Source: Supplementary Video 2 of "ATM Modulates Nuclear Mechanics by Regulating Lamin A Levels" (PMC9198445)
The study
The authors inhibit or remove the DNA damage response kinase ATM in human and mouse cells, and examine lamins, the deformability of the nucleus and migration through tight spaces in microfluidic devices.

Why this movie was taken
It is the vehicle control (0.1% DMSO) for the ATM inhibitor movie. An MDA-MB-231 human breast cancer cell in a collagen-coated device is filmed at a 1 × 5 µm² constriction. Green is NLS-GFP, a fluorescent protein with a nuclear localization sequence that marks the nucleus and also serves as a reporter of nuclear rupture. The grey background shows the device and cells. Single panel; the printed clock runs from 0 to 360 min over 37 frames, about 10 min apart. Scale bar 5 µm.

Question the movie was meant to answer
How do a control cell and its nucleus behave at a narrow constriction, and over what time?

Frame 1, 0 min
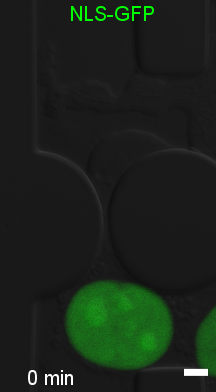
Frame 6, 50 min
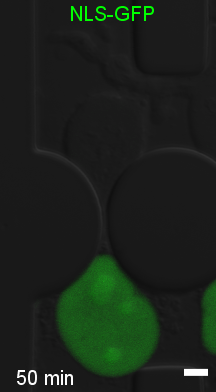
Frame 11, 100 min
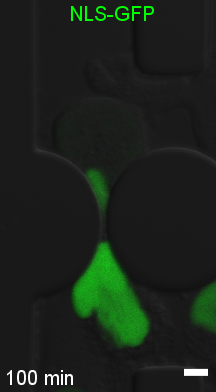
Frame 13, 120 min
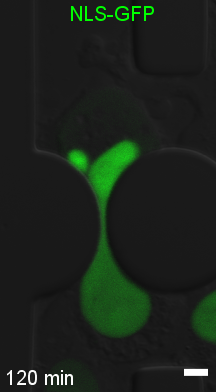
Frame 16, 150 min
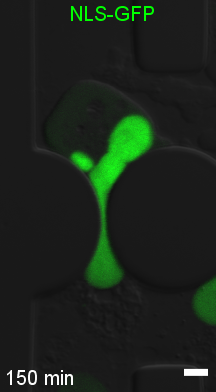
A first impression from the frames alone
The nucleus seems to rotate by roughly 50 degrees before it enters, turning its long axis toward the gap. Seen: three bright patches are matched between 0-10 min and 50-70 min. The large one moves from the side of the nucleus to the end facing the gap, the middle one from the gap-facing side to the flank, and the third from the flank to the rear. All three turn in the same direction by about 40-55 degrees (estimated by eye), and the long axis changes from lying across the funnel to pointing along it. Stretching along the channel alone would not carry the patches so far around. Inference: the early shape change that Note 1 called mostly deformation also includes rigid rotation, which could let the nucleus present its narrow end to the gap. The turn happens during the bright, patch-free interval at 20-40 min, so rolling while partly rounded is possible. Nuclear rotation by cytoskeletal motors is known in other cells; the driver here is unknown.

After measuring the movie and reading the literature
One nucleus turns 47 degrees before the gap
In the one breast cancer cell where it could be tracked, the nucleus with its nucleoli turned about 47 degrees in 30 minutes before passing a narrow gap, so that its long axis pointed roughly along the channel, and then stopped turning; why it turned was not tested.

This rests on one nucleus: 1 of 1 with landmarks that could be followed, and 0 of 2 other movies where the test could be made. The tests for cause and benefit (many cells, inhibitors, faster 3D imaging) cannot be run on these files.

A nucleus meeting a gap far narrower than itself could stretch into it or first turn to face it. In this control breast cancer cell, a turn comes first. The nucleus starts across the funnel, its long axis 73-77° from the channel. Three nucleoli serve as landmarks. From 10 to 50 min their triangle rotates by 48 ± 3° and grows by 16%; in the quiet intervals measured, it turns only 0.6-5.5°. Size order and handedness are kept, and every other pairing fits badly.

The first reader worried that the patches vanish at 20-40 min. They vanish only in green. The transmitted-light layer shows the same three bodies throughout. Tracking there gives 18, 34 and 47° at 20, 30 and 40 min, then a hold at 46-47° to 70 min; backward tracking retraces the path. The device moves by no more than 3 pixels.

Stretch alone misses the nucleoli by about 22 pixels (4.7 µm); adding a rotation of 42-46° cuts this to about 5. Some results qualify the picture. At 20 min the outline has swung 35° but the nucleoli only 18°, so early reshaping contributes. The remaining 5-pixel miss means the turn is not perfectly rigid. The axis ends about 22° short of the channel. The green template search was ambiguous at 20-40 min. Tilt out of plane is not excluded.

The cause is untested. The gap lies left of the nucleus's starting centre and the right pillar faces its right flank, so both would turn it clockwise, as seen; the turn coincides with a rounded rear cell edge. I favour passive guidance (about 50%), but the off-centre lever arm is small after 20 min. Motors, chance and turning of the whole cell remain open; cytoplasmic tracking failed. A benefit is not shown: passage lasted until 250 min.

In Video 3 the outline also swings toward the channel, but that nucleus is lobed and its landmarks could not be followed.

I found no mention of the turn in the paper; Figure 5A shows this cell at 0 and then 80 min, skipping it. The nearest paper opened, a review, cites dynein-driven nuclear rotation but not, in the passages seen, rotation before entry. What is left as new is one well-measured instance, and a caution for strain maps based on outlines.

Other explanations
1. Strain only: about 2%. Against: 22 px miss versus about 5 px with rotation.
2. Different nucleoli or focal plane: about 2%. Against: continuous DIC tracking, size order and handedness kept. Some out-of-plane tilt is possible: triangle scale dips to 0.92, then rises to 1.14-1.16.
3. Stage or image rotation: under 1%.
The following are competing or overlapping causes of a real turn:
4. Whole cell body turns with the nucleus: about 30%, overlapping the passive explanation. Cytoplasmic tracking failed, so this is undecided.
5. Active microtubule-motor (dynein) rotation: about 25%. For: known in other cells. Against: nothing specific; the stop at the funnel fits mechanical guidance somewhat better.
6. Chance rotation unrelated to entry: about 20%. For: one cell, no repeat, incomplete alignment. Against: only 0.6-5.5° per 10 min in the quiet intervals measured.

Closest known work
Nearest opened: PMC12867410 (review, passages). It cites Wu et al. 2011, 'How dynein and microtubules rotate the nucleus', under motor shear forces, and discusses rear contraction and front-to-back pressure in constriction entry. Same: nuclear rotation is known; same cell type. Differs: the passages seen describe no rotation before entry. Wu et al. was not opened.
PMC11574006 (passages): nucleoli in MDA-MB-231 in 2 µm constrictions. Same landmarks and cells; differs: scores fusion and fission, no rotation match.
PMC11338266 (searched): nuclear deformation in hydrogel channels; no match for rotation or orientation.
PMC8177636 (passages): forces inferred from nuclear shape; rotation appears only as coordinate matrices.
PMC6627020 (passages): rotates outlines to best overlap, removing rotation rather than reporting it.
PMC5896979 (passages): automated transit analysis; only image rotation. PMC6015082: no match.
Left as new: a landmark-based measurement of a turn of about 47° before entry, in one nucleus. The search covers only open papers' titles and abstracts, and movies in those papers may show the same.

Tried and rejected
Rotated three-point GFP template: ambiguous in frames 3-5 (bright optima -60°, 45°, -105°; dark optima -85°, -145°, -75°), clear only in frames 6-8 bright (45, 40, 45°); dark optima of -80 to -85° there conflict but are weaker (1.9-2.6 against 3.7-4.5). DIC tracking replaced it. First drift test used a featureless window and failed; redone on edges. Video 3 migrating nucleus: tracking failed. Video 3 neighbour as a still control: peak picking jumped between objects (scale 0.33-0.75), so its angles are unusable and there is no independent still-nucleus control; only the quiet intervals of the same nucleus serve. Cytoplasmic flow: unreliable. Nine literature searches; none returned a title or opening on nuclear rotation before constriction entry.

